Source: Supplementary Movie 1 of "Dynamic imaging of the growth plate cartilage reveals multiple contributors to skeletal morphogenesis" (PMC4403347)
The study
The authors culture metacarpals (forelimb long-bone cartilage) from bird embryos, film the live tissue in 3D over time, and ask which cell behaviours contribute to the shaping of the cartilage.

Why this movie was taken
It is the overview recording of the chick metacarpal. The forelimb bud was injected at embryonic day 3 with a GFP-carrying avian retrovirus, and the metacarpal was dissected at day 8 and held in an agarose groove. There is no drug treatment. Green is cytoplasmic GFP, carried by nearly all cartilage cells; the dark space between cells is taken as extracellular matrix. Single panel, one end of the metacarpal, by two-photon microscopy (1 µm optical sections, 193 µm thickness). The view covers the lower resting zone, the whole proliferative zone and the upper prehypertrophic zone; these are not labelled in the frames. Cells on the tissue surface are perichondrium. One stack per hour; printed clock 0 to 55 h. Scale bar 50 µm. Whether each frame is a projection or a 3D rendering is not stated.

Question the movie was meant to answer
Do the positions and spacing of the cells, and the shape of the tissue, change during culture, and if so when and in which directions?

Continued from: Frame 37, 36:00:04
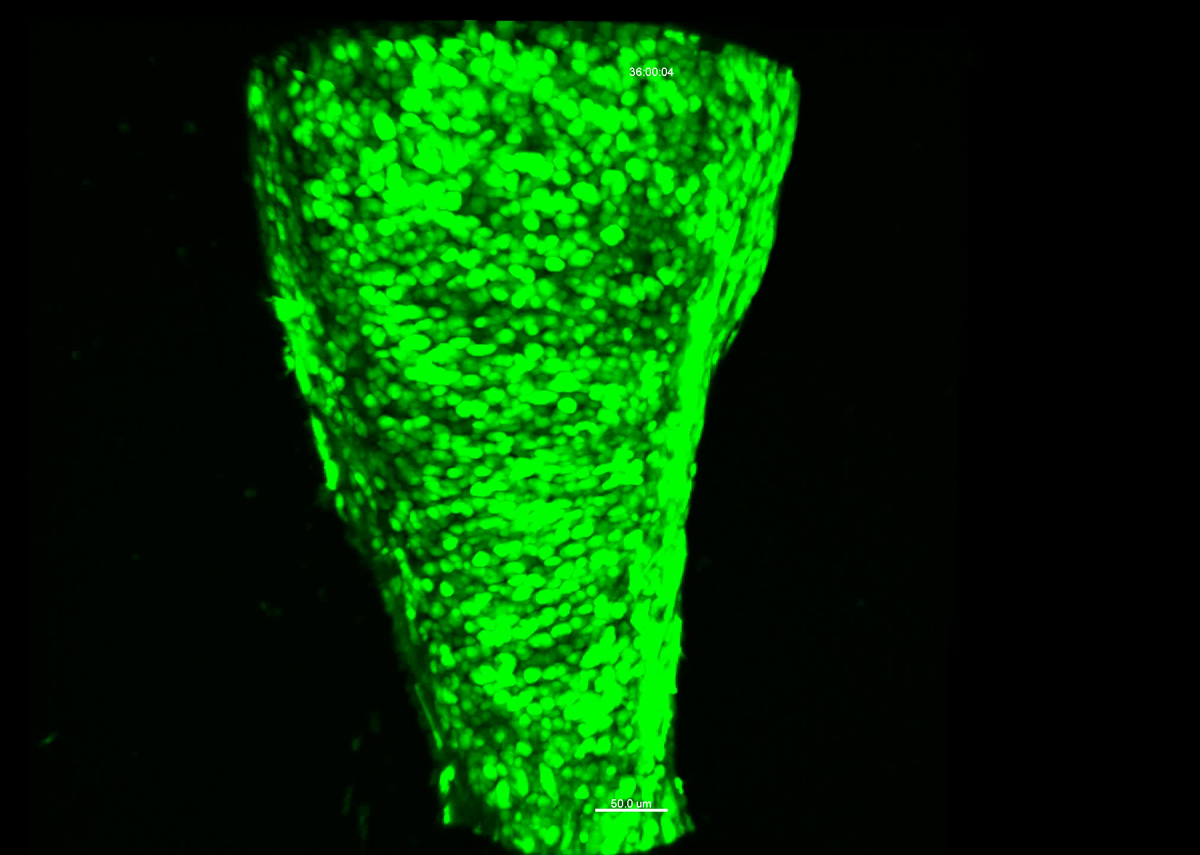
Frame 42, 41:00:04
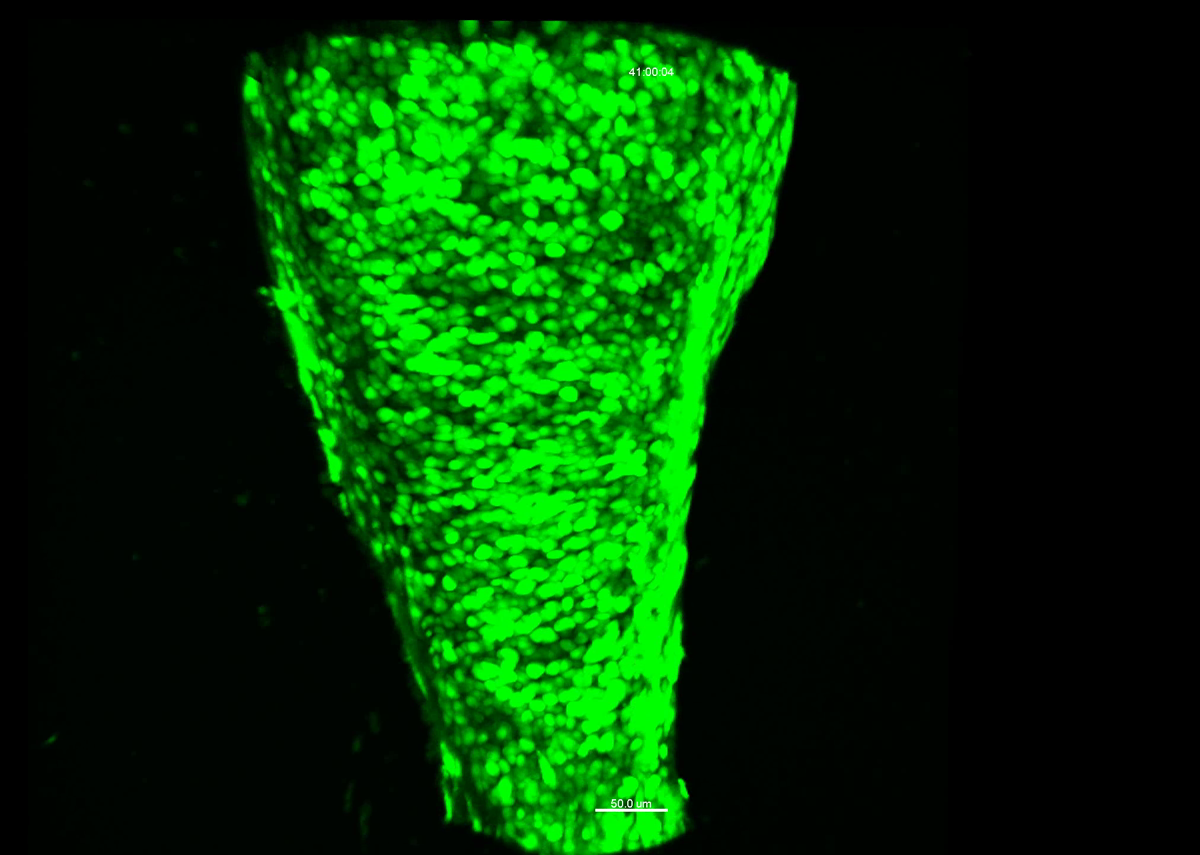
The cartilage keeps lengthening and is beginning to speed up again. Rounded chondrocytes move outward by about 9 µm, mid-shaft cells by 5–7 µm and those near the narrow end by only 2–3 µm, so cells separate lengthwise by about 1.7% in 5 h, faster per hour than before. That gradient means true stretch, not just the whole explant sliding, and it is greatest among the flattened shaft cells at about 2–3%. Sideways separation is only about half a percent. Distinctive chondrocytes and clusters stay beside the same neighbours, so growth probably still comes from added matrix or cell volume.

Perichondrial cells keep changing shape. The ragged outline shaftward of the surface cell followed earlier smooths by about 38–39 h into a long axial cell, while the followed cell persists and keeps extending short projections throughout, moving about as far as adjacent cartilage. This favours active protrusion over the early damage suggested before. The thin process near the narrow end disappears, and slender surface cells on that corner lengthen, probably through continued spreading.

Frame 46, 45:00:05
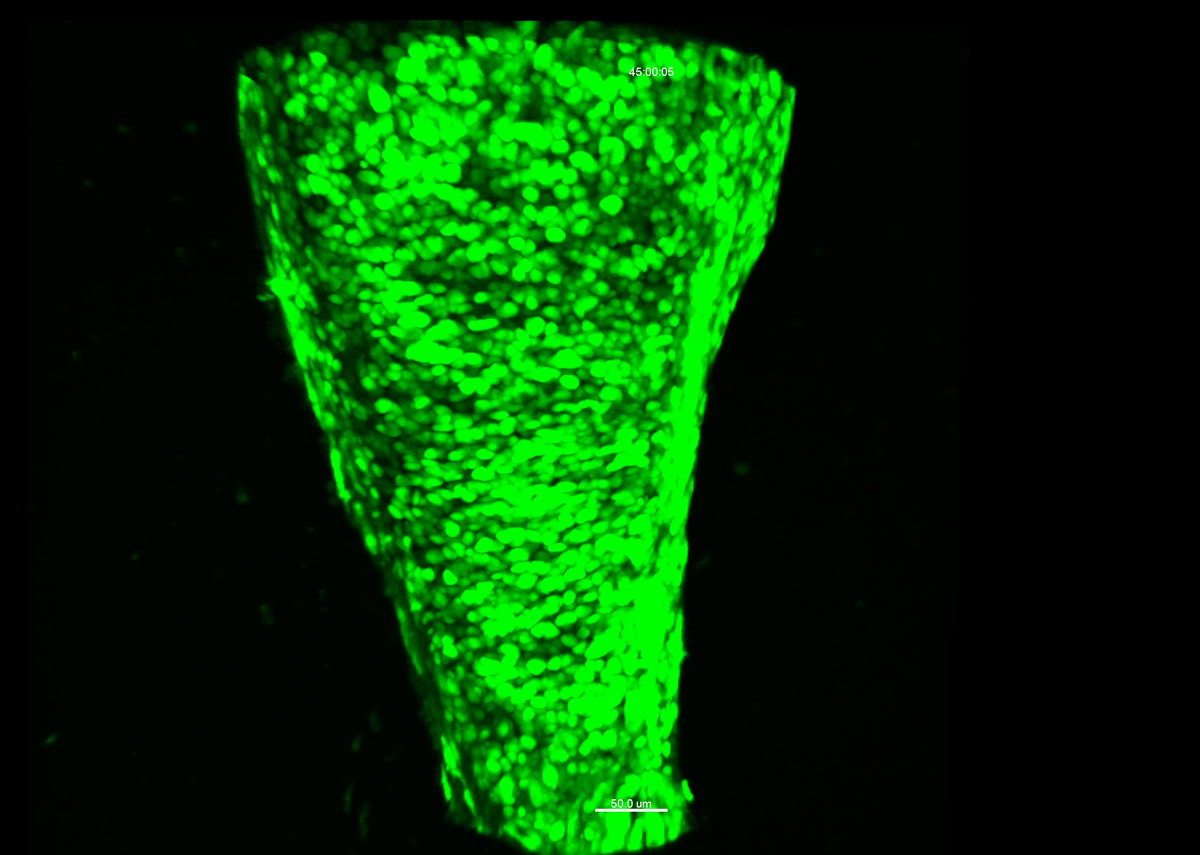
The cartilage is lengthening faster, mainly within the flattened shaft cells. The rounded chondrocytes travel outward as a block, by about 10–11 µm, while cells deeper in the shaft move 6–8 µm and those toward the narrow end only 1–3 µm. That gradient amounts to roughly 2–3% axial stretch in the shaft over 4 h, against about 1% among the rounded cells, and simple sliding cannot explain it. Cells also separate sideways by nearly 1%, more per hour than before, even though the outline shows little change because narrower tissue is moving into each level. Clusters keep their neighbours, so matrix or cell volume added between flattened cells still fits best.

On the perichondrium, the ragged surface cell lags slightly behind adjacent cartilage, moving about 7–8 µm while keeping its projections. Shaftward, a bright blunt cell gives way to a thin axial spindle. On the opposite flank, the bright perichondrial layer spreads inward over the lower shaft. At the narrow end, long axially aligned cells were already present and change little; the recorded volume stops there, so no cut surface need be involved.

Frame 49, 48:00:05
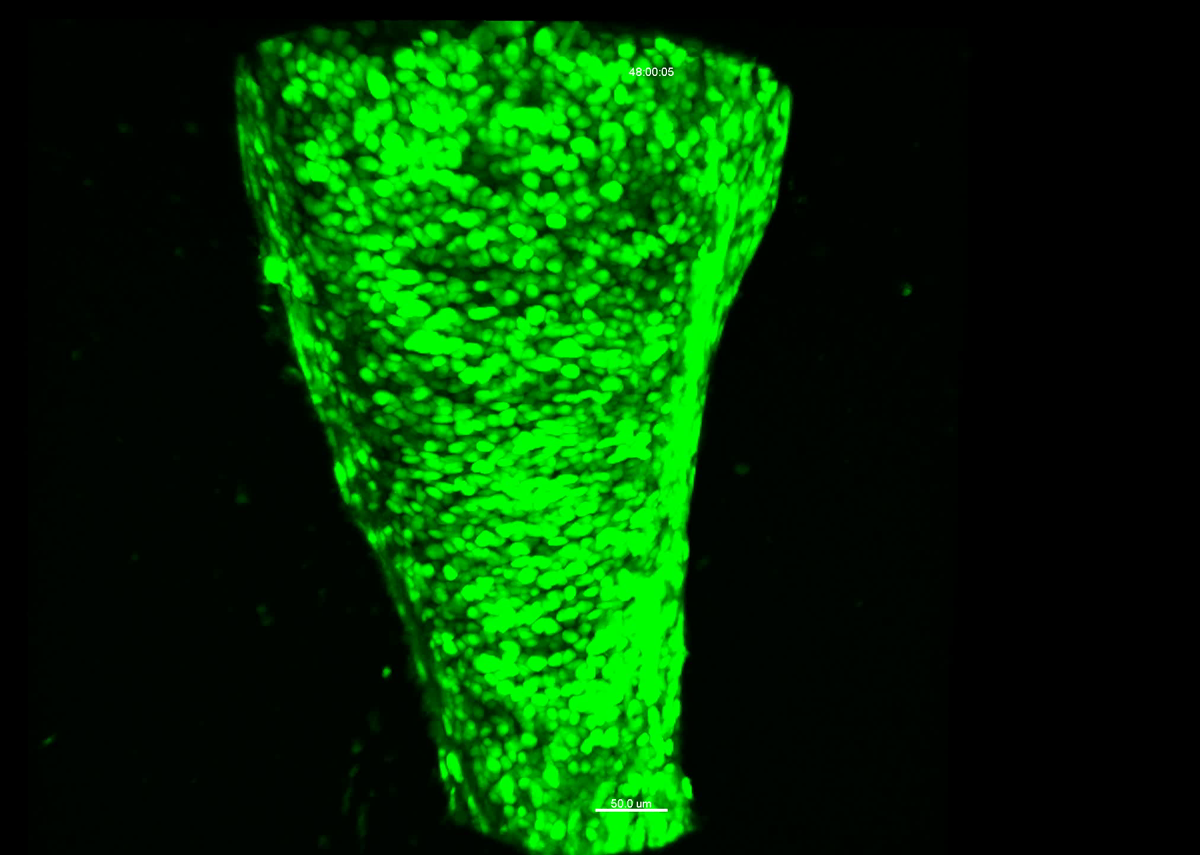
The flattened shaft cells are still lengthening the cartilage, with no sign of slowing. Rounded chondrocytes move outward by about 10 µm in 3 h, those midway along the shaft by about 5–6 µm and those near the narrow end by only about 1–2 µm. This gives roughly 2–3% stretch along the shaft but only about 1% among the rounded cells, while cells separate sideways by less than 1%. Chondrocyte clusters keep their outlines and neighbours, so axial addition of matrix or cell volume remains likelier than intercalation. Persistent growth this late also makes swelling after dissection a poor explanation for the whole movement.

On the perichondrium, the followed surface cell loses its ragged outline and becomes smoothly rounded in the last hour, moving about 12 µm, now slightly ahead of adjacent cartilage. A small fragment of its projections is left behind off the flank. It may be retracting, preparing to divide, detaching or dying; rounding alone can't distinguish these. Shaftward, a long spindle gives way to shorter cells by about 47 h, through retraction, division or replacement by neighbours.

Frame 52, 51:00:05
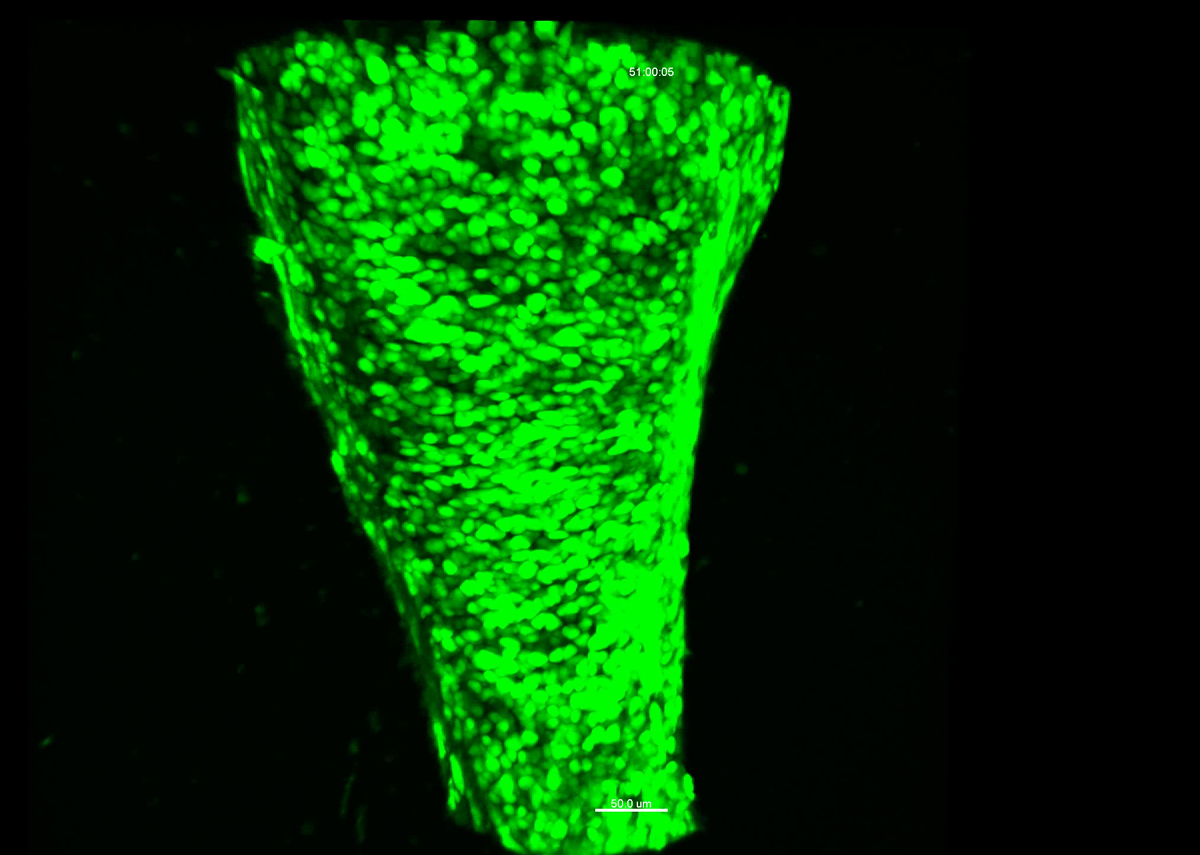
The cartilage keeps lengthening at about the same or a slightly faster pace, still mostly in the flattened shaft cells. Rounded chondrocytes move outward by about 10 µm in 3 h in similar hourly steps, against 5–7 µm mid-shaft and only 1–2 µm near the narrow end. That is roughly 2% axial stretch overall, and cells also separate sideways by a little under 1% in the broad end and about 1% in the shaft. Bright clusters keep their outlines and neighbours, so matrix or cell volume added between flattened cells still explains this better than intercalation.

In the perichondrium, the followed surface cell does not divide or disappear. It turns angular and bulges further off the flank, travelling about 13 µm, now well ahead of the adjacent cartilage. This favours migration over the division or death suggested by its rounding, although detachment remains possible. A long axial strand becomes clearer just shaftward of it, either its trailing process or a neighbouring spindle cell. By the last hour, a thin process points away from the flank at the broad end, probably a perichondrial protrusion.

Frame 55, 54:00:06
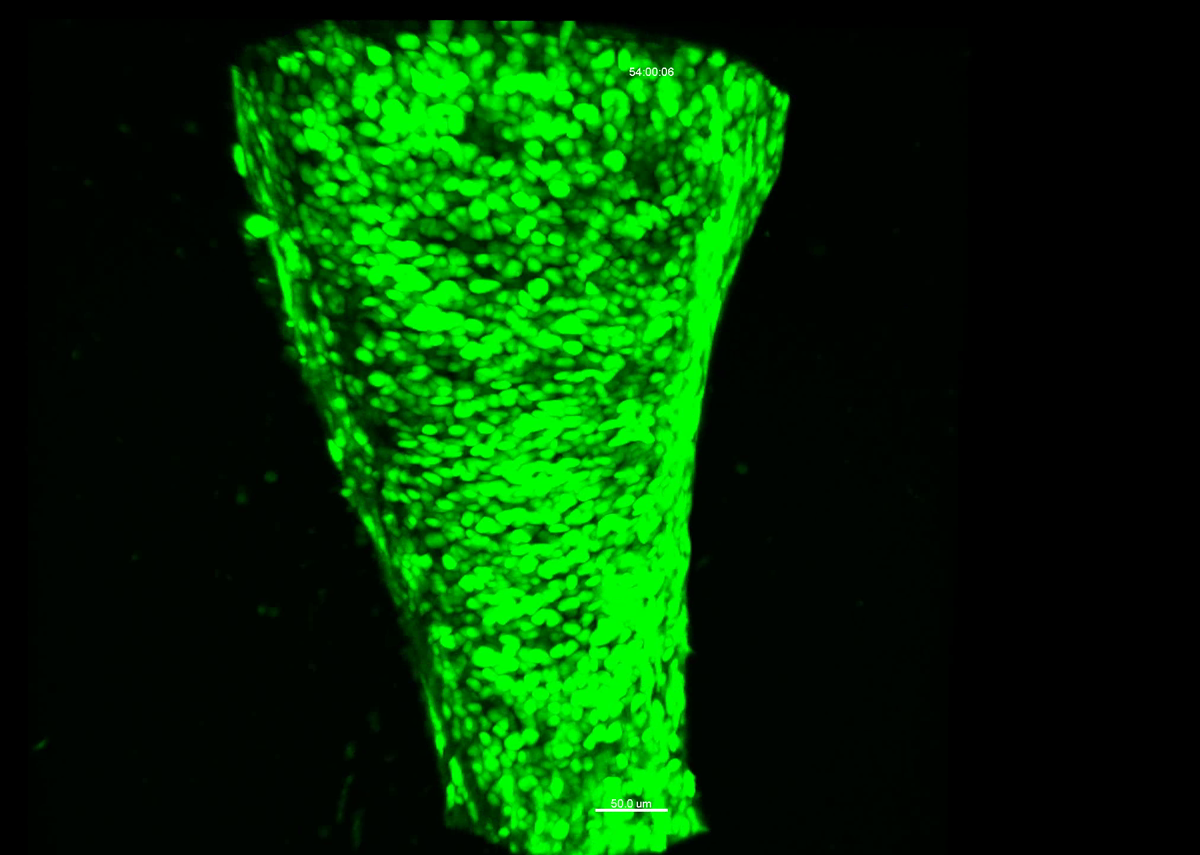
The cartilage is lengthening faster in the last hours of culture. Rounded chondrocytes move outward by about 12 µm in 3 h, mid-shaft cells by about 5–7 µm and those toward the narrow end by 2 µm or less, giving roughly 2.7% axial stretch. The shaft stretches most, at about 3%, but the rounded cells nearest it now spread apart almost as much. Cells also separate sideways by about 1–1.5%, so growth is mainly but not purely longitudinal. Distinctive clusters keep their neighbours. Matrix or cell volume added between cells thus remains the simplest explanation, although their separate contributions, and that of division, remain unresolved.

The followed perichondrial cell advances about 16 µm, ahead of adjacent cartilage, and becomes smoother, while the strand shaftward of it persists. This strengthens the case for active migration. Nearer the broad end, another surface cell bulges from the flank by 53 h, then lies flatter and slightly shaftward at 54 h, against the cartilage's motion, so it probably moves or spreads independently. The thin process at the broad end is gone, probably retracted.

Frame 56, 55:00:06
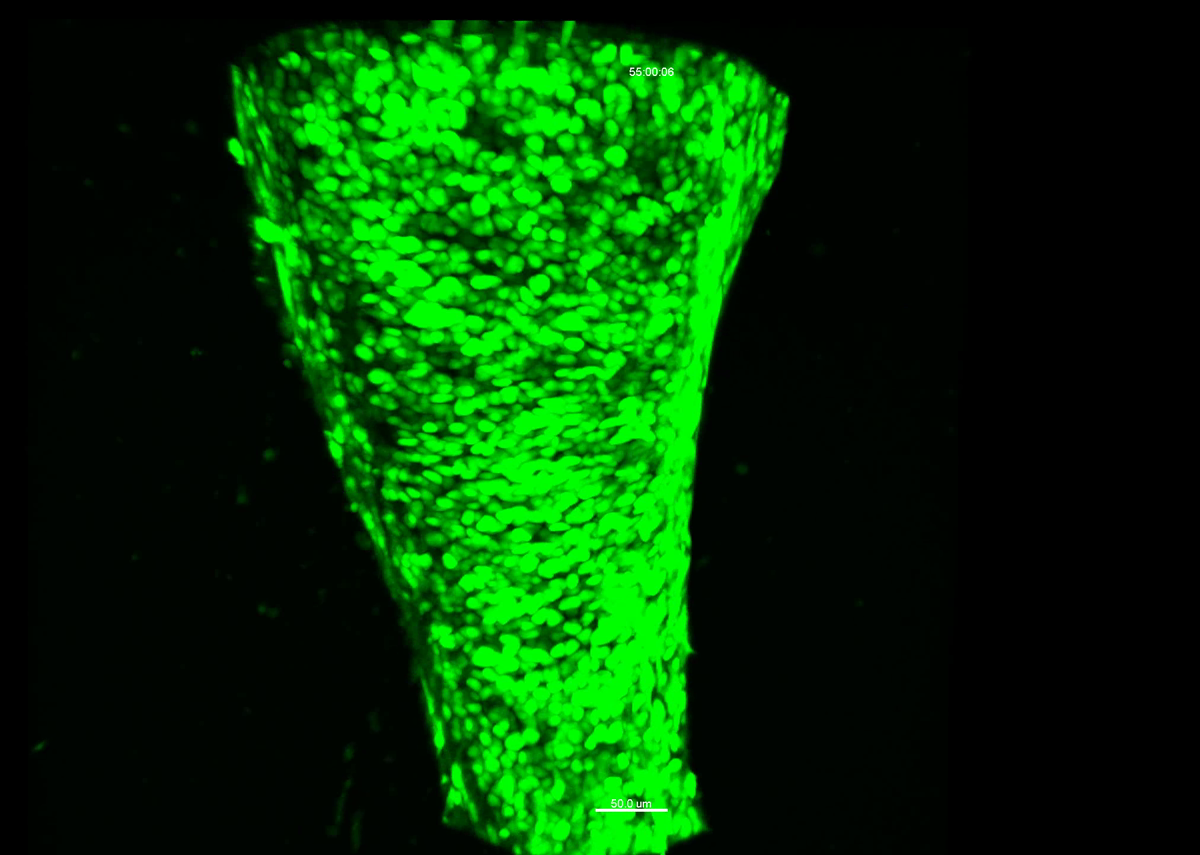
The cartilage is still elongating quickly in the final hour, most strongly in the flattened shaft. Rounded chondrocytes move outward by about 3 µm, mid-shaft cells by roughly 1.5 µm and those near the narrow end hardly at all, a stretch of almost 1% in one hour, with sideways separation of about 0.3–0.5% and clusters keeping their neighbours. Over 55 h, then, near-equal in-plane growth of the broad end gave way to mainly longitudinal growth, which slowed to a minimum near 28–30 h and then gradually accelerated, with slight widening returning after about 41 h. Matrix or cell volume added between flattened cells best explains this, but the movie alone cannot apportion them or exclude division.

The followed perichondrial cell stops advancing, turns angular and spreads onto the flank, shifting a micrometre or two shaftward against the cartilage's motion. That makes detachment or death less likely and shows its migration isn't steadily directed. The other surface cell, which had flattened, bulges again and moves outward about 6–8 µm, at least twice as far as nearby cartilage. Some perichondrial cells thus seem individually motile, whereas chondrocytes are mainly carried by tissue expansion.

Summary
Chondrocytes lengthen this cartilage template by adding matrix, volume and possibly new cells. The flattened shaft cells lie across the axis, so material added between them would push mainly lengthwise. Over 0–12 h the tissue grew fast in both in-plane directions: cells spread apart by about 3–5% every 4 h along the axis, and by about 9–10% in total sideways in the broad end and upper shaft, less toward the narrow end. Widening then nearly stopped, while lengthening slowed from about 1.2% an hour at the start to a minimum near 0.15% an hour at 28–30 h. It then gradually recovered to almost 0.9% an hour by 55 h, and cells again separated sideways by about 3–5% from 41 to 55 h. Altogether the tissue lengthened by roughly a third, against about 15% sideways in the broad end and upper shaft and about 5% near the narrow end. Stretch was usually greatest among the shaft cells, but the rounded cells also spread apart. Chondrocyte clusters kept their neighbours, so tissue expansion probably carried them. Some perichondrial cells instead moved individually, extending and retracting projections. The movie does not separate matrix, cell volume and division as drivers. In a companion recording from the same study, eight marked chondrocytes divide and their daughters lie mostly side by side across the axis. Other live imaging of chick metacarpals found that such sisters can later pivot into line with the axis (PMC5634781); rearrangements that small could be missed here.

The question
The movie answers this partly. Positions and tissue shape clearly change. Comparing 0 h with 12 h shows lengthening plus widening of the broad end and upper shaft, whereas 12 to 41 h shows slow, almost purely axial growth, and 41 to 55 h faster axial growth with slight sideways separation. The opposite movements near the two ends in the first hours, and the graded displacements afterwards, show true stretch rather than sliding alone. Distances between recognisable cells increase mainly along the axis. Late widening is easy to miss in the outline, because narrower tissue moves into each level as the bone lengthens. Both ends of the view are limits of the recorded volume, so cells leave it and total bone length isn't seen. Spacing between immediate neighbours isn't resolved, because cells overlap in depth and brightness changes. Expansion into depth is also unseen.

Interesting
1. Lengthening accelerates from about 30 h to 55 h, following the slowdown. Cells may recover matrix production or enlarge. I am fairly sure of the change, because relative spacing isn't affected by sliding and a companion longitudinal section through the tissue shows the same trend. Tracking across several explants, with matrix pulse-labelling and cell-volume measurements, would test the cause.

2. Perichondrial cells can move independently of the cartilage: one surface cell leads at 8–16 h, lags at 29–36 h, leads again at 48–54 h, then reverses at 55 h. This could reflect migration or weakened attachment in culture. I am fairly sure of the independent movement, less so of its cause. Membrane labelling, actin inhibition and comparison with fixed, uncultured bones would help.

3. On one flank, a bright lengthwise perichondrial band, faint at 0 h, extends some 50–60 µm toward the narrow end between 16 and 36 h, against the cartilage's motion, and later spreads inward over the lower shaft. Surface cells may be spreading, gathering or dividing; rising GFP or tissue rotation could also contribute. My confidence in real spreading is moderate, and in true thickening low. Cross-sections, EdU labelling and local perichondrium removal would test this and whether the layer restrains widening.

